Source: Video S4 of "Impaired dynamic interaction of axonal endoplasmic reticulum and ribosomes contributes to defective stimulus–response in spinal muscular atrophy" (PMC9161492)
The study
The authors culture motoneurons from the spinal cords of E13.5 mouse embryos, from a model of spinal muscular atrophy (Smn-/-;SMN2tgtg) and from controls (Smn+/+;SMN2tgtg). They study the endoplasmic reticulum (ER) and ribosomes in axon terminals.

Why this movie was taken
It is the control-genotype (Smn+/+;SMN2tgtg) recording of the growth cone core, the central part of the axon tip; a companion movie shows the same region in an Smn-/-;SMN2tgtg cell. The neuron expresses mCherry-KDEL, an ER marker delivered by lentivirus; the single greyscale channel shows it (bright = ER signal). There is one panel. Cells were kept 6 days in culture and filmed live by epifluorescence at 37 °C, 60x objective, in Tyrode's solution with 5 ng/ml BDNF. Images were taken every 2 s for 15 min; the printed clock runs from 00:00 to 15:00 (taken as min:s). The file has 271 frames, fewer than 2 s intervals would give, so spacing per file frame is uncertain. No scale bar.

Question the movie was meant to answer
How does the ER in the growth cone core of a control motoneuron behave over 15 min?

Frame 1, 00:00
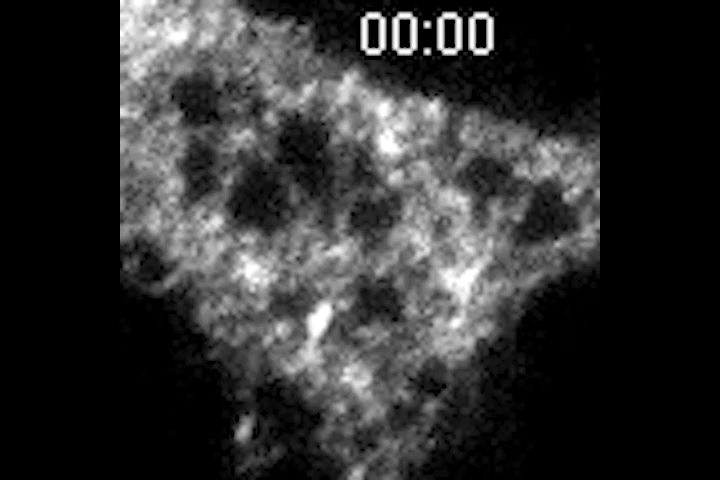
The growth cone core of this control motoneuron is packed with ER, the membrane network that runs from the cell body down the axon and, at the tip, stores calcium and can support local protein synthesis and membrane supply; in hippocampal axons, intact ER tubules are needed for proper local translation (PMC11338522). mCherry-KDEL is retained in the ER lumen, so its signal reports where ER volume lies, not ribosomes or calcium. In other cultured cells, ER tubules mainly slide along existing microtubules or ride their growing ends (PMC7090928), and in axons myosin Va helps to keep ER in place (PMC3040190). The movie asks how much remodelling occurs over 15 min in a cell that still has SMN, the protein lost in spinal muscular atrophy.

At the start, the ER forms a dense, uneven meshwork across the core and becomes sparser toward a tapering extension, where an isolated punctum lies just outside the main network. Several rounded gaps are nearly free of marker, including one between the core and the taper; large organelles or vacuoles probably exclude the ER there, although thin or locally retracted cytoplasm could look the same. The brightest patches, including a compact elongated one and a branched one, are probably clustered tubules, small sheets or swollen lumen, since epifluorescence blurs overlapping membranes together. One frame cannot show which of these structures are stable.

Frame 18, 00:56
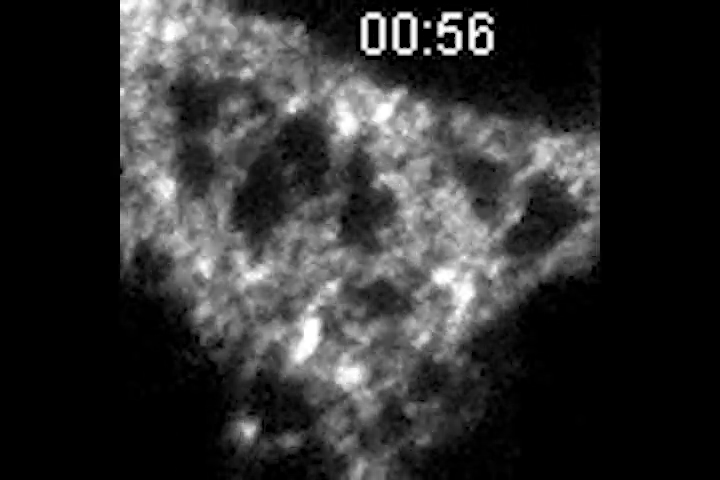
The ER is remodelling locally within a scaffold that mostly stays put. The compact bright ER patch near the taper rounds up within about 10 s, sends out a thin strand toward the core from about 00:20, then lengthens and shifts toward the taper by 00:56, with the strand fainter at 00:46 and clear again at the end. A tubule drawn from a reservoir of clustered membrane would look like this, probably pulled by a microtubule motor or a growing microtubule end; lumenal marker flowing into an existing tubule, or a tubule moving into focus, could look similar.

Near one margin, the bright ER cluster holds its place until about 00:36, then rearranges into two patches. The marker-poor gaps persist but change outline, and two neighbouring ones now look nearly continuous, so the ER between them has thinned or moved. This favours deformable obstacles or shifting ER borders over rigid holes. The isolated punctum stays near its site, and a faint strand at 00:36–00:46 suggests it may be tethered to the network.

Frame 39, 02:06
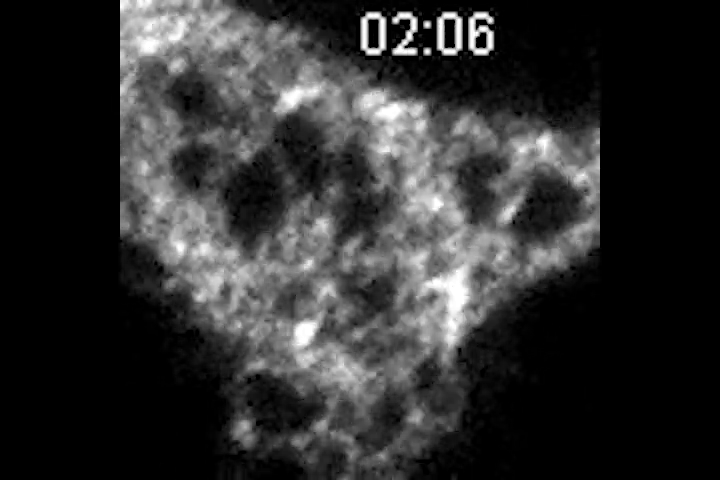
The ER keeps reshaping around persistent sites, and while some connections reverse within seconds, one holds. A straight strand stands between the two outer gaps, already clear near 00:49 and still sharp at 02:06, so a tubule can stay in place for over a minute, probably because it lies along a stable microtubule or is anchored at both ends.

The compact patch near the taper behaves differently. It loses its coreward strand by 01:20, stays compact through 01:32, shows a strand in the same direction again at 01:46–01:52 and is compact once more at 02:06. Repeated extension and withdrawal along one track would explain this better than a single outgrowth, although focus changes or lumenal filling of a standing tubule remain possible.

The branched patch at the opposite margin loosens around 01:20, then gathers into a longer, brighter structure by 02:06, consistent with membrane clustering locally. ER also returns between the two central gaps by 01:20–01:32 and thins again by 01:52, so their earlier apparent joining was not a lasting merger.

Toward the taper, thin strands increasingly outline marker-poor spaces from 01:42. One now borders the isolated punctum, strengthening the idea that it belongs to the network, though blur cannot prove lumenal continuity.

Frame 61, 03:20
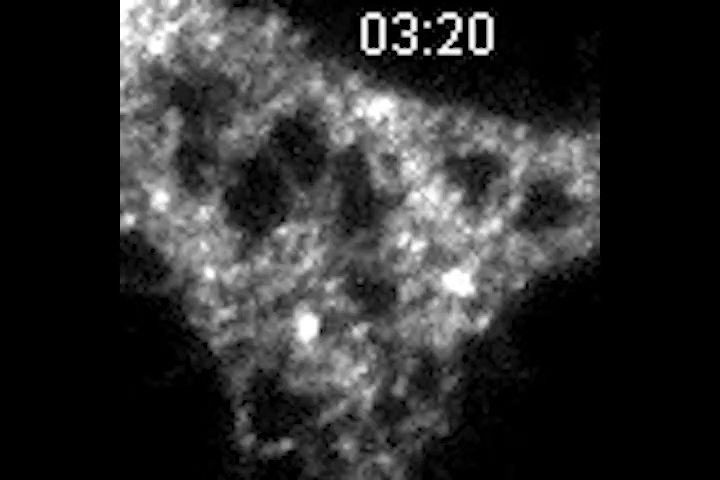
The core's ER is condensing in one place and loosening in another, with the overall scaffold kept. The branched patch, elongated at 02:06, breaks into two by 02:20, loses its lower part and condenses by 02:42 into a compact cluster that then holds its place to 03:20. Withdrawal of its arms into a retained membrane hub, perhaps anchored, would explain this; lumenal marker draining from tubules that remain could look similar.

The straight ER strand between the outer gaps lasts until 02:56, about two minutes in all. By 03:06 it has given way to a bright patch nearer the core, which fades by 03:20 as ER encroaches on the outer gap. The strand probably retracted or slid along a microtubule, then spread into the mesh, though a focus shift could contribute.

The compact patch near the taper puts out a short side arm at about 02:26–02:42, at a steep angle to its usual coreward strand, so it can connect in more than one direction. The arm is gone by 02:46 and the patch is drawn out lengthwise until about 03:06, then rounds by 03:20. Nearby, the formerly isolated punctum is drawn into a curved strand by 02:42 that still borders a gap at 03:20, supporting its membership of the network.

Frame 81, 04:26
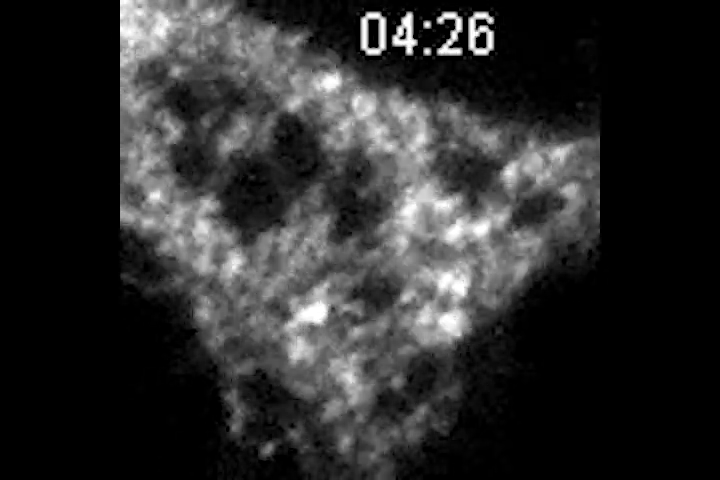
The ER is redistributing between neighbouring sites without dismantling the scaffold. The compact marginal cluster keeps its place to 04:16, then splits by 04:26, while a second patch closer to the cell edge, first distinct around 03:42–03:52, becomes nearly as bright. The inner cluster does not dim as the edge patch brightens, so independent clustering fits at least as well as a transfer of membrane or lumenal marker between them. At 04:16 the cluster also sends a thin strand inward, toward the compact patch, which is faint 10 s later.

The compact patch near the taper again extends a coreward strand at 03:30, supporting repeated use of one track. From 03:50 to 04:20 the elongated patch then shifts coreward by about half its own width, as the ER-poor space just coreward of it fills to about half its earlier area. A pull along that track would suit this, but the mesh closing around the patch could also carry it. A second, fainter patch lies beside it by 04:26.

A strand reappears between the two outer gaps at 03:30 and spreads by 03:42, so its earlier loss was not permanent. After 04:02 ER fills in around the outermost gap, shrinking it and favouring a mobile ER border over a rigid obstacle. The curved strand near the taper is reduced to a punctum by 04:26.

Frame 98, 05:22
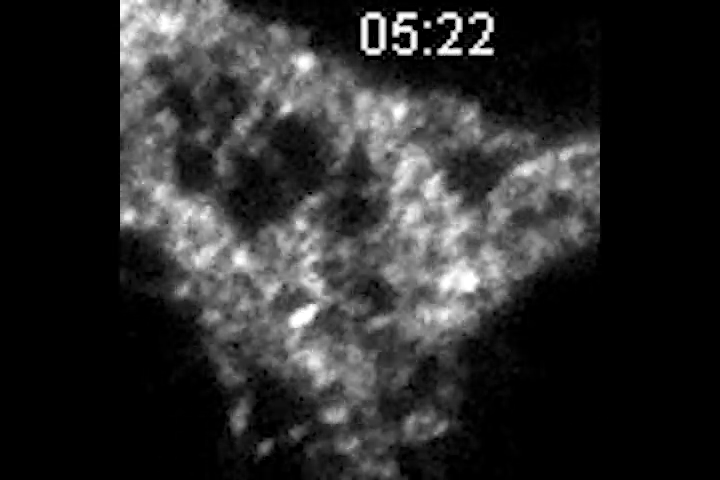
The ER continues to rearrange between neighbouring sites while its overall scaffold persists. At the margin, the inner cluster brightens around 04:40 and splits into a row of bright spots by 04:46, while the patch nearer the cell edge stays bright until about 05:00. The edge patch then fades almost completely within about 15 s, and by 05:22 the inner cluster is a single bright mass. The inner cluster does not gain signal as the edge patch fades, so this looks like independent dispersal and clustering, or spreading into the mesh, more than content handed back to the inner hub. From 04:29 to about 04:42 a long, thin strand again runs inward from the inner cluster, on much the same line as at 04:16, which suggests a reused track.

The two central gaps, separated by faint ER at 04:26, join again by 05:12, with thin straight strands lining their border. ER has mostly filled the outermost gap by 05:22, so both boundaries remain deformable.

Toward the taper, the punctum extends a short strand at 04:46 and a straight strand appears nearby at 04:52, then both fade. A curved strand returns at 05:12 and shortens within 10 s, consistent with brief tubule extension and withdrawal, or with tubules passing through focus. The compact patch persists, alternately rounding and elongating.

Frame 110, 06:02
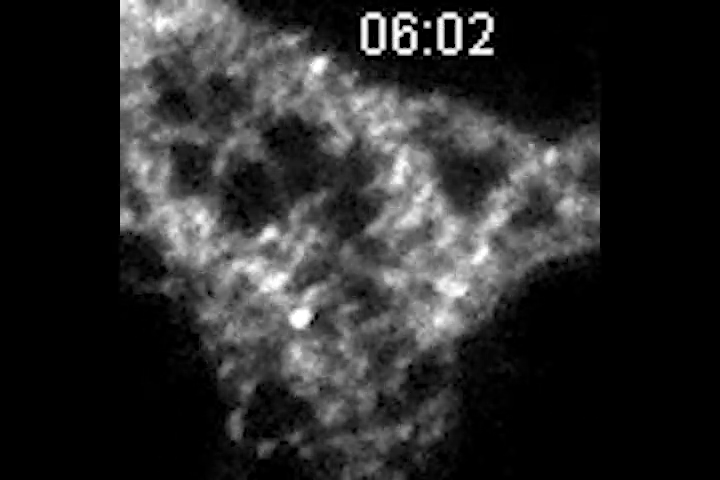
ER in the core is drawing out into aligned strands and then partly regathering, which suggests tubules sorting along microtubule tracks rather than drifting at random. The inner marginal cluster, a single mass at 05:22, stretches by 05:30, loosens, and by 05:50–05:56 gives way to roughly parallel strands. By 06:02 bright patches stand near its old site, supporting a persistent membrane hub, though lumenal marker flow could also redistribute signal.

The strand between the two outer gaps straightens and brightens from 05:42, then becomes more beaded by 06:02. The outermost gap, nearly filled at 05:22, reopens alongside it, so that filling was reversible.

The compact patch near the taper shows a coreward strand from 05:36 to 05:56, longer-lasting than several earlier ones. By 06:02 the patch is round and a short strand lies just coreward, apparently separated. The tubule may have detached or narrowed below detection, and a focus shift remains possible. ER also thins between the central gaps and their taperward neighbour.

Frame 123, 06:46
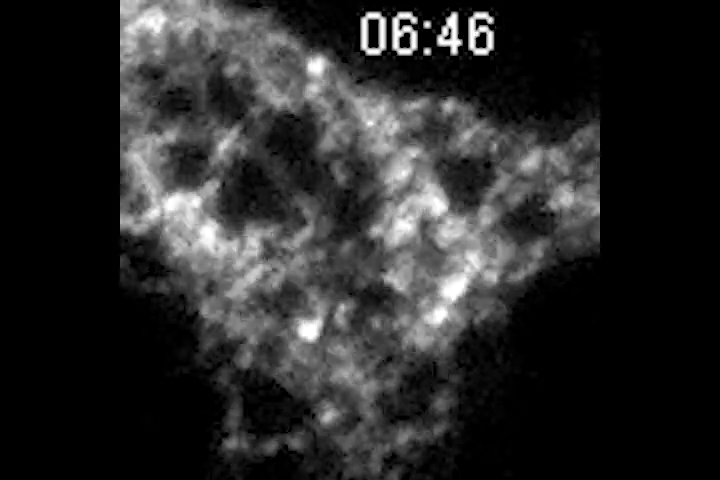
Much of the core's brightest ER moves along the border of the central gaps instead of dispersing through the mesh. At 06:02 it lies as patches between these gaps and the compact patch near the taper. It forms a short bar by 06:16, loosens by 06:26, then regathers progressively farther from the compact patch, becoming dense at 06:40 and lining the gap's flank by 06:46, with fainter parallel strands near its old site. Stepwise sliding of clustered tubules along microtubules would explain this; one patch emptying while a neighbour fills, or a focus shift, could look the same.

The strand separating the central gap from its smaller neighbour straightens by 06:32 and nearly reaches the relocated cluster by 06:46, perhaps forming a new junction. Across the core, two patches at the margin brighten from 06:40, while the strand between the outer gaps loses its straight alignment.

The compact patch elongates by 06:10, probably reabsorbing the short detached strand, then shifts slightly toward the taper after 06:32. It again behaves as a mobile but persistent reservoir.

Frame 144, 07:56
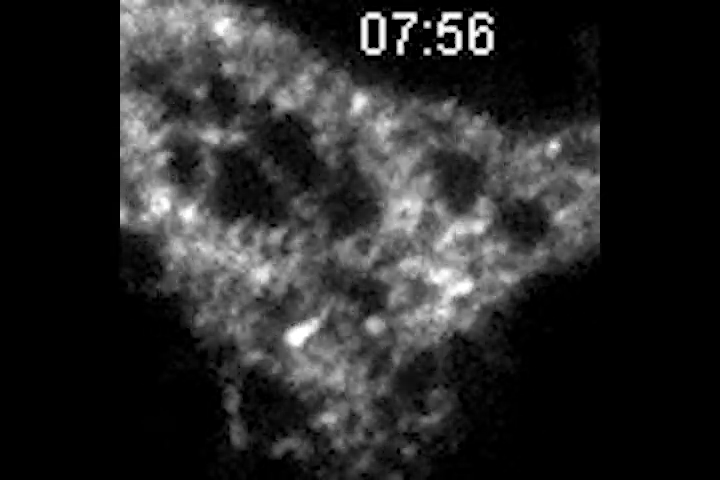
The core's ER makes a brief long-range connection and then rebuilds the partition between the two central gaps. By 07:10 a thin, nearly straight strand runs from the bright punctum at the margin, past the tip of the large central gap, to the strand beside its smaller neighbour. A tubule sliding or growing along a microtubule would explain this, though lumenal marker could have filled one already there. The link is lost by 07:20; the inner segment remains, then shortens and swings into a bar on the gaps' outer rim by 07:56, suggesting that one anchor was released or replaced.

From about 07:20 ER gathers between the two central gaps, and from 07:30 to 07:56 a narrow strand crosses them and meets that rim bar. A tubule extending between the rim and the far side would separate the gaps this way, so the bar may be its anchored root.

The cluster flanking the central gap condenses into two spots by 07:10 that largely hold their places, favouring retained membrane hubs after its earlier displacement. At the opposite margin, ER briefly encircles a small marker-poor space at 07:00–07:10, then regathers into short bands. The compact patch is elongated from 07:10 and bears a tapering coreward strand at 07:56, again reusing that track.

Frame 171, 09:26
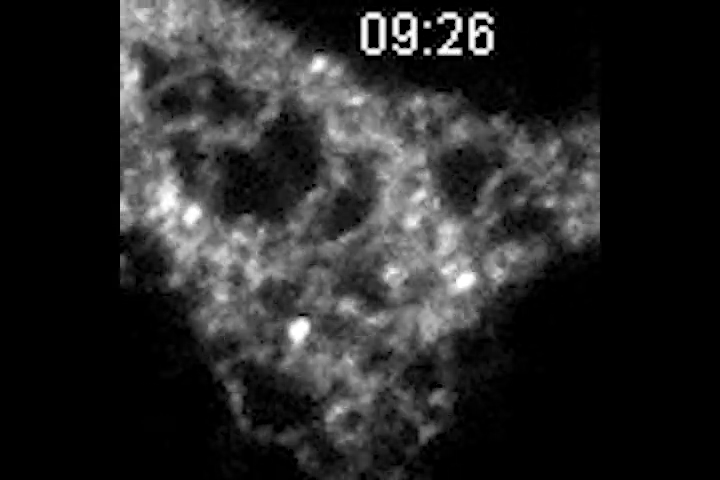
The ER between the two central gaps withdraws in one direction, leaving the clearest joining of these gaps so far. The faint partition still spans them at 08:12, is broken by 08:40 into a tongue attached on the outer rim, shrinks to a stub by 09:12 and is almost absorbed into the rim by 09:26. A tubule or narrow sheet losing its far anchor and retracting would explain this; vacuole fusion is possible, but earlier joinings reversed and the space stays lobed. Meanwhile the short bar beside it lengthens into a continuous strand along the rim, and by 09:26 a thin arched strand crosses the neighbouring outer space, so ER is still bridging gaps elsewhere.

Between the two gaps at the opposite side, aligned strands return from 08:56. The nearby marginal cluster condenses into a compact spot. The patch near the taper loses its coreward strand by 08:12 and stays compact and nearly stationary, its longest quiet spell yet, perhaps because it is anchored.

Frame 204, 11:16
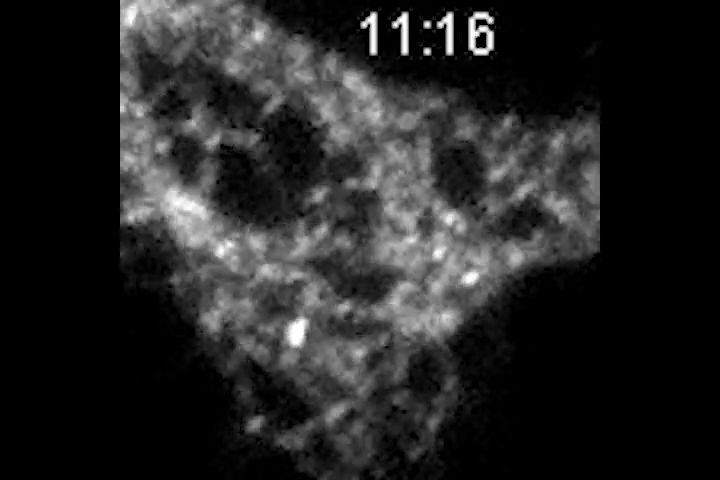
The ER rebuilds the partition between the two central gaps and then withdraws it again, so the joining seen at 09:26 was reversible. A faint bridge is present at 10:02; at 10:20 a straight strand spans the gaps from a bright spot on the outer rim, and by 10:40 it has gone, leaving membrane at the rim that stays as a short bar or stub to 11:16. Repeated extension from one retained rim site, perhaps along a microtubule, would explain this, though the strand could have passed through focus. The reversal argues further against vacuole fusion. The arched strand over the neighbouring space has already gone by 09:46.

The compact patch near the taper ends its quiet spell, showing a coreward strand from about 10:52 that is lost by 11:16. In the taper, a chain of ER spots at 10:52–11:02 becomes one long, continuous strand at 11:09–11:12 and begins to break up again by 11:16. Spots that line up and fuse, or a beaded tubule whose narrow parts fill with lumenal marker, would both look like this.

At the opposite margin, ER briefly aligns into parallel strands at 10:02. The two spots flanking the central gap spread into a broader band by 11:16. The marker-poor space between core and taper, present since the start but narrowed by surrounding ER until about 10:30, widens again from 10:40.

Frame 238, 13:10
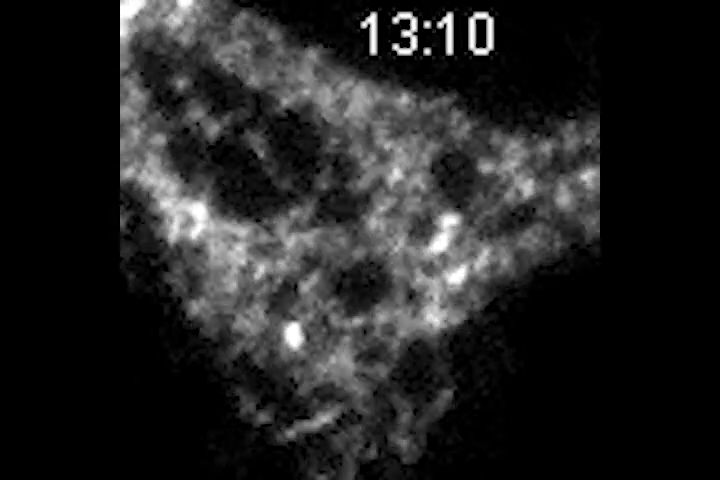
The ER rebuilds the partition between the two central gaps more slowly than before, this time starting from an isolated-looking spot. The spot is distinct by 11:52 and round at 12:12. It then lengthens inward by 12:32 and by 12:56 is a narrow strand along most of the gaps' shared border, still there at 13:10. Gradual extension along a microtubule would explain this, although lumenal filling or a focus shift could contribute. Meanwhile ER thins between these gaps and their smaller neighbour, leaving separate spots by 13:10, so one boundary forms as another is lost.

At the margin beside the outer gaps, two bright spots keep their places, brighten and join into one elongated cluster by 12:50–13:10, probably neighbouring hubs coalescing or filling with lumenal marker. The space between core and taper rounds up, sharpens and grows a little beyond its size at the start, so a large organelle there is plausible but unproven. The compact patch stays anchored while its coreward strand comes and goes between about 12:16 and 12:46, and a straight strand returns nearer the taper from about 13:00.

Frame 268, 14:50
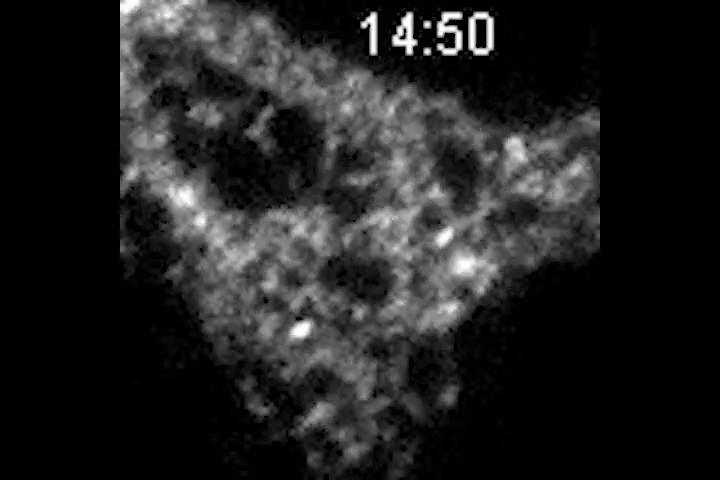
The core's ER ends the recording still reshaping, and the partition between the two central gaps breaks, refills and then withdraws. The strand present at 13:10 shortens from 13:23 and is only separate spots at 13:30–13:36, one near the rim and others along its old line. By 13:40–13:50 these have joined again into a thick strand across the gaps. A tubule that beads, with lumenal marker squeezed out of its narrow parts and then returning, would explain this; fission and re-fusion, or a focus shift, could look the same. The strand is shorter by 14:00, withdraws toward the outer rim after about 14:20 and is a hooked tongue by 14:32–14:50, leaving the gaps broadly joined. Regrowth and retraction at one rim site supports a retained anchor or microtubule track there. A curved strand arches around the neighbouring outer space at 14:00 but is gone by 14:16.

The elongated cluster beside the outer gaps shrinks to a compact spot by 13:26, so its coalescence was short-lived, although a spot remains near that site to 14:50. A straight strand between those gaps returns by 14:50. Toward the taper, the compact patch holds its place until 14:00, then tilts and shifts slightly coreward, while the nearby straight strand, which holds for about a minute, shortens into a thicker patch. The space between core and taper persists but flattens, which suits a deformable organelle or a shifting ER border.

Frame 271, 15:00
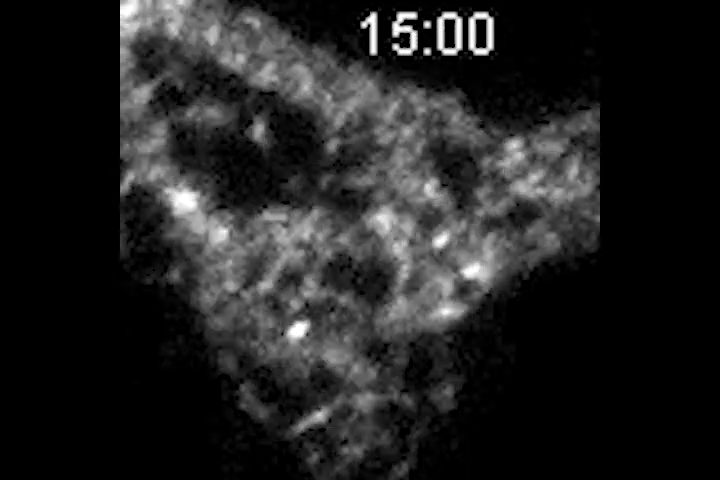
The ER is still remodelling within seconds as the recording ends, with no sign of settling. Toward the taper, the thick patch seen at 14:50 is less distinct by 14:56, and a thin straight strand lies at its site by 15:00. A clustered tubule pulled taut along a microtubule would explain this, though realignment or a focus shift could too. The tongue between the central gaps holds until 14:56, then shrinks to a spot barely linked to the rim, much like the isolated-looking spot from which the partition regrew earlier. The strand between the outer gaps is lost again, while membrane or lumenal marker gathers into a patch beside the space between core and taper.

The compact patch near the taper scarcely moves. Over 15 min, this control core therefore combines lasting membrane hubs with short-lived, often reversible connections. Motor pulling and microtubule growth remain inferred, and this cell alone cannot show what SMN contributes.

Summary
The ER in this control growth cone core works as a lasting scaffold with quickly changing connections. In other cultured cells, ER tubules slide along microtubules or follow their growing ends (PMC7090928), and myosin Va helps to keep ER in axons (PMC3040190). mCherry-KDEL shows only where ER lumen lies, so those forces are inferred here. A compact ER patch near the taper stays within a small area from 00:00 to 15:00, repeatedly showing and losing a coreward strand (for example around 00:20–00:56, 03:30, 07:56 and 10:52–11:12). At one margin, a branched patch condenses by 03:20 and later disperses and regathers near the same site. Separately, a bright cluster beside the central gaps moves along their border by 06:46, and bright ER stays there to the end. A long strand links distant sites at 07:10 and is lost within 10 s, whereas a straight strand between the outer gaps lasts about two minutes, to 02:56. The partition between the central gaps forms by 07:30–08:10, withdraws by 09:26, spans them at 10:20, is gone by 10:40, regrows by 12:56, breaks and refills at 13:30–13:50, and withdraws again. The marker-poor area around these gaps ends only modestly larger than at the start, by roughly 10–25%.

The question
In this control core, the ER is continuously dynamic. Strands last from seconds to about two minutes, clusters condense and loosen over tens of seconds to minutes, and the meshwork and some hubs persist. The fine ER pattern loses about half of its frame-to-frame similarity in roughly two minutes. The movie answers this clearly at the qualitative level: 00:00, 03:20, 06:46, 11:16 and 15:00 show the compact patch persisting amid rearrangement, and 07:10–07:20 and 10:20–10:40 show rapid loss of connections. It answers only partly how the ER moves, because epifluorescence cannot fully separate tubule movement from lumenal filling or focus shifts, and no tubule speeds were measured. Total signal also falls by about a third, probably by bleaching, so late dimming alone is not evidence of ER loss. One control cell cannot show variability or what SMN contributes.

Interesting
First, the compact patch persists while its coreward strand recurs. It could be an anchored membrane reservoir feeding one microtubule track, although it also puts out a side arm at 02:26–02:42. I am confident of its persistence, but only moderately of the track. Imaging a membrane ER marker with labelled microtubules, then mild nocodazole, would test this.

Second, the partition regrows near one rim site, and the space between core and taper narrows by about half at 04:30–05:30 and later reopens near the same place. The ER may be closing around and yielding to large organelles, or the cytoplasm may be thinning locally. I am confident that these borders move reversibly, but unsure what fills the spaces. Labels for endolysosomes and mitochondria, a cytosolic fill and confocal stacks would distinguish these.

Third, the cluster beside the central gaps brightens at its new site within about 15 s as its old site dims (06:32–06:46), suggesting that membrane slid or lumenal content passed along the border. My confidence is moderate that the two changes are linked and low on the mechanism. Other neighbouring hubs (04:26–05:22) change without matching gains and losses. Photoactivating a lumenal marker in one hub while tracking a membrane marker would show whether content passes and whether membrane moves with it.

